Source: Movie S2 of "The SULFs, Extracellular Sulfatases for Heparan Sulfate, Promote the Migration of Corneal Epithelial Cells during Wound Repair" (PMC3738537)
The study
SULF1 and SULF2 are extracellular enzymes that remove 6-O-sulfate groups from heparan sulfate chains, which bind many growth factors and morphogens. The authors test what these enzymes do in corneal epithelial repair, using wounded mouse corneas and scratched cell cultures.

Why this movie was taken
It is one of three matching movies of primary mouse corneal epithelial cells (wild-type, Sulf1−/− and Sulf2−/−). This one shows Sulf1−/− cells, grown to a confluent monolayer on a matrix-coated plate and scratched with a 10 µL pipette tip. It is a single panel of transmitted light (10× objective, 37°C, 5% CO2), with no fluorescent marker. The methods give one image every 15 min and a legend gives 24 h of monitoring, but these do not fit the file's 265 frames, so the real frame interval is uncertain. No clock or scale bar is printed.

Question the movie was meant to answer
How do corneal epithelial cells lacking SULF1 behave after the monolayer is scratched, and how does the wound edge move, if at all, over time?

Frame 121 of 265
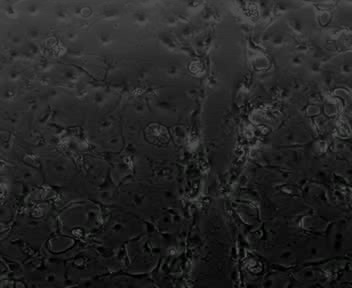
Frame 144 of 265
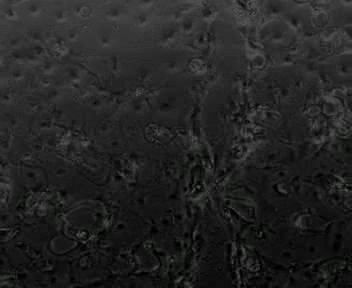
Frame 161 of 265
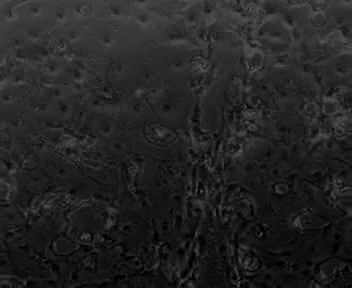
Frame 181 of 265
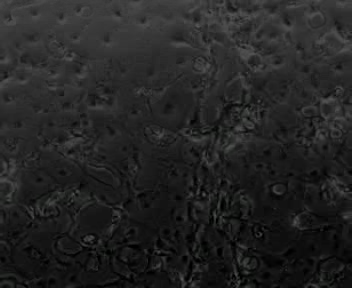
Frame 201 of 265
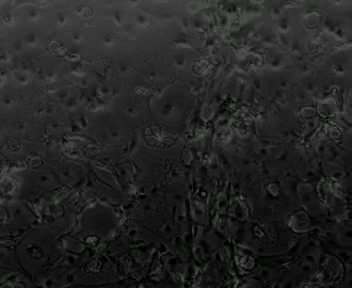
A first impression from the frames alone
A large, smooth, round area forms deep in the sheet, gains a scalloped granular rim and later becomes less distinct. My notes do not describe this. From about frame 121 a curved outline encloses a patch that becomes a nearly round, featureless disc, clearest around frames 197-217, several nuclei wide and ringed by refractile material. By frames 240-265 its rim looks more irregular. It takes shape while deep rows are moving toward the seam. It could be a fluid-filled dome (transporting epithelia are known to form these in culture), a hole torn in the sheet by migration tension, or one very large flat cell. A hole would mean that closing the scratch costs integrity elsewhere. A dome would mean the sheet is sealed and pumping. Neither is known to depend on SULF1 here.

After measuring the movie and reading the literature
One-cell-sized clear patches form behind scratch wounds
In one movie each of normal, Sulf1-lacking and Sulf2-lacking mouse corneal cells, smooth one-cell-sized patches appear behind a closing scratch (four patches followed, three of them traced back to an outline around one nucleus), so they do not require loss of SULF1, but whether they are holes, fluid domes or giant vacuoles is untested.

What the patch is cannot be settled here. Telling a hole from a dome, vacuole or thin cell needs height, membrane or tracer data, and linking it to wounding needs unscratched sheets. None exists in these files.

The patch itself is real. The Sulf1-/- movie has about 53 distinct images, and the patch lasts through about 33 of them while drifting toward the seam. It is absent early. At frames 85-100, before the reported start, an outline encloses one nucleus. The nucleus then lies toward the seam and joins a bright rim by 175-190. A blank disc about 31 px wide remains, largest at 185-190 and later smaller and ragged; it is not seen to close.

The controls are the useful result. Four patches were followed in three primary mouse movies, one movie per genotype: one in Sulf1-/-, one in wild type and two in Sulf2-/-. Three of the four began as an outline round one nucleus or nucleus-like body that moved to the seam-side rim. The fourth was already smooth when first seen. Loss of SULF1 is therefore not required. Only the wild-type patch collapsed nearly completely; one Sulf2-/- patch shrank strongly, and the other two only partly. Two THCE movies showed none in a few poorly exposed frames.

My leading inference, at about 45%, is that a large flat cell retracts or dies and leaves a temporary hole. The blank interior, halo and compact rim material fit. Several measurements do not. The Sulf1-/- disc is smoother than its own speckled scratch; brightness is inconclusive. One of three scratch margins measured does not resemble the disc rim, and the wild-type rim shares a dark outer band with a long-lived oval. A giant vacuole (20%), dome (15%) and thin cell (15%) stay open.

The bolder idea, that scratch closure tears cells loose, has thin support. Patch peak falls near sealing in two of four cases. Tissue lengthened across three of four patches, but in wild type it lengthened more in a comparison band than across the patch, and one Sulf2-/- span only shortened. Tension and leakage were not measured.

Patches were chosen by eye; the outline detector gave this size for 30% of random seeds, so areas are only relative.

The paper reports edge speed and closure and does not mention patches in the passages read; Fig 3, the assay's only figure, has no images. The nearest paper opened models transient holes in moving monolayers; domes are also known. What is left is a modest example, useful as a caution that sheets called confluent may not be uniform behind the wound edge.

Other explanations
1) Giant vacuole with the nucleus pushed aside (about 20%). For: one nucleus displaced in 3 of 4; in Sulf1-/- it keeps an offset of about 16-17 px from the disc centre (frames 125 and 165, by eye); the starting outline (about 45 px) is large enough to contain the disc. Against: in WT the nucleus-like body becomes a small bright ring at 125-140 and is then not seen. 2) Fluid-filled dome (about 15%). For: round, smooth, changing size. Against: 3 of 4 begin as an outline with one nucleus; no roof nuclei seen, but there is no focus series. 3) A thin living cell or lamella still covering the area (about 15%). For: a cell fills it at the start; the Sulf1-/- disc lacks the scratch speckle. Against: no nucleus inside at 190-235. 4) Compression or focus artefact (under 5%): lasts about 33 distinct images, moves with the sheet and recurs. Within the hole reading, cell death, active retraction and tearing by tension cannot be told apart.

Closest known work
Nearest opened: PMC13469578 (passages), a model of spontaneous, sometimes transient holes in moving monolayers, citing MDCK experiments on soft substrates. Same: openings inside a moving sheet that can heal. Differs: simulation, topological defects, no scratch, no one-cell origin. PMC10690596 (opened in passages): fluid-filled MDCK domes that swell and shrink; differs: confluent non-migrating sheets. PMC11542918 (opened in passages): one giant vacuole filling a cell; differs: suspended cells with disrupted actin. Not opened, search abstracts only: PMC7810754, PMC4309897, PMC4510701, PMC12527913, on closure of gaps or extrusion sites. Left as new: only the example itself, smooth patches traced to single-nucleus outlines in 3 of 4 cases in mouse corneal scratch movies, without a shown mechanism.

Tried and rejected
SULF1 requirement: rejected, as 3 of the 4 patches are in WT or Sulf2-/-; relative frequency by genotype cannot be judged from one movie each. Local stretch as cause: not supported. Across the Sulf1-/- disc 100 to 124 to 107 px against 100 to 112 to 103 elsewhere; WT 90 to 95 to 81 across the patch against 90 to 103 to 77 elsewhere; Sulf2-/- patch 1 80 to 96 to 82; patch 2 70 to 33. Radial outline as a detector: rejected, 30% false hits. Brightness as a hole test: inconclusive because of the lighting gradient. Rim profile as a hole test: mixed. Not every smooth ringed body forms during repair: a small oval in the Sulf1-/- field is there from frame 1 to the end.

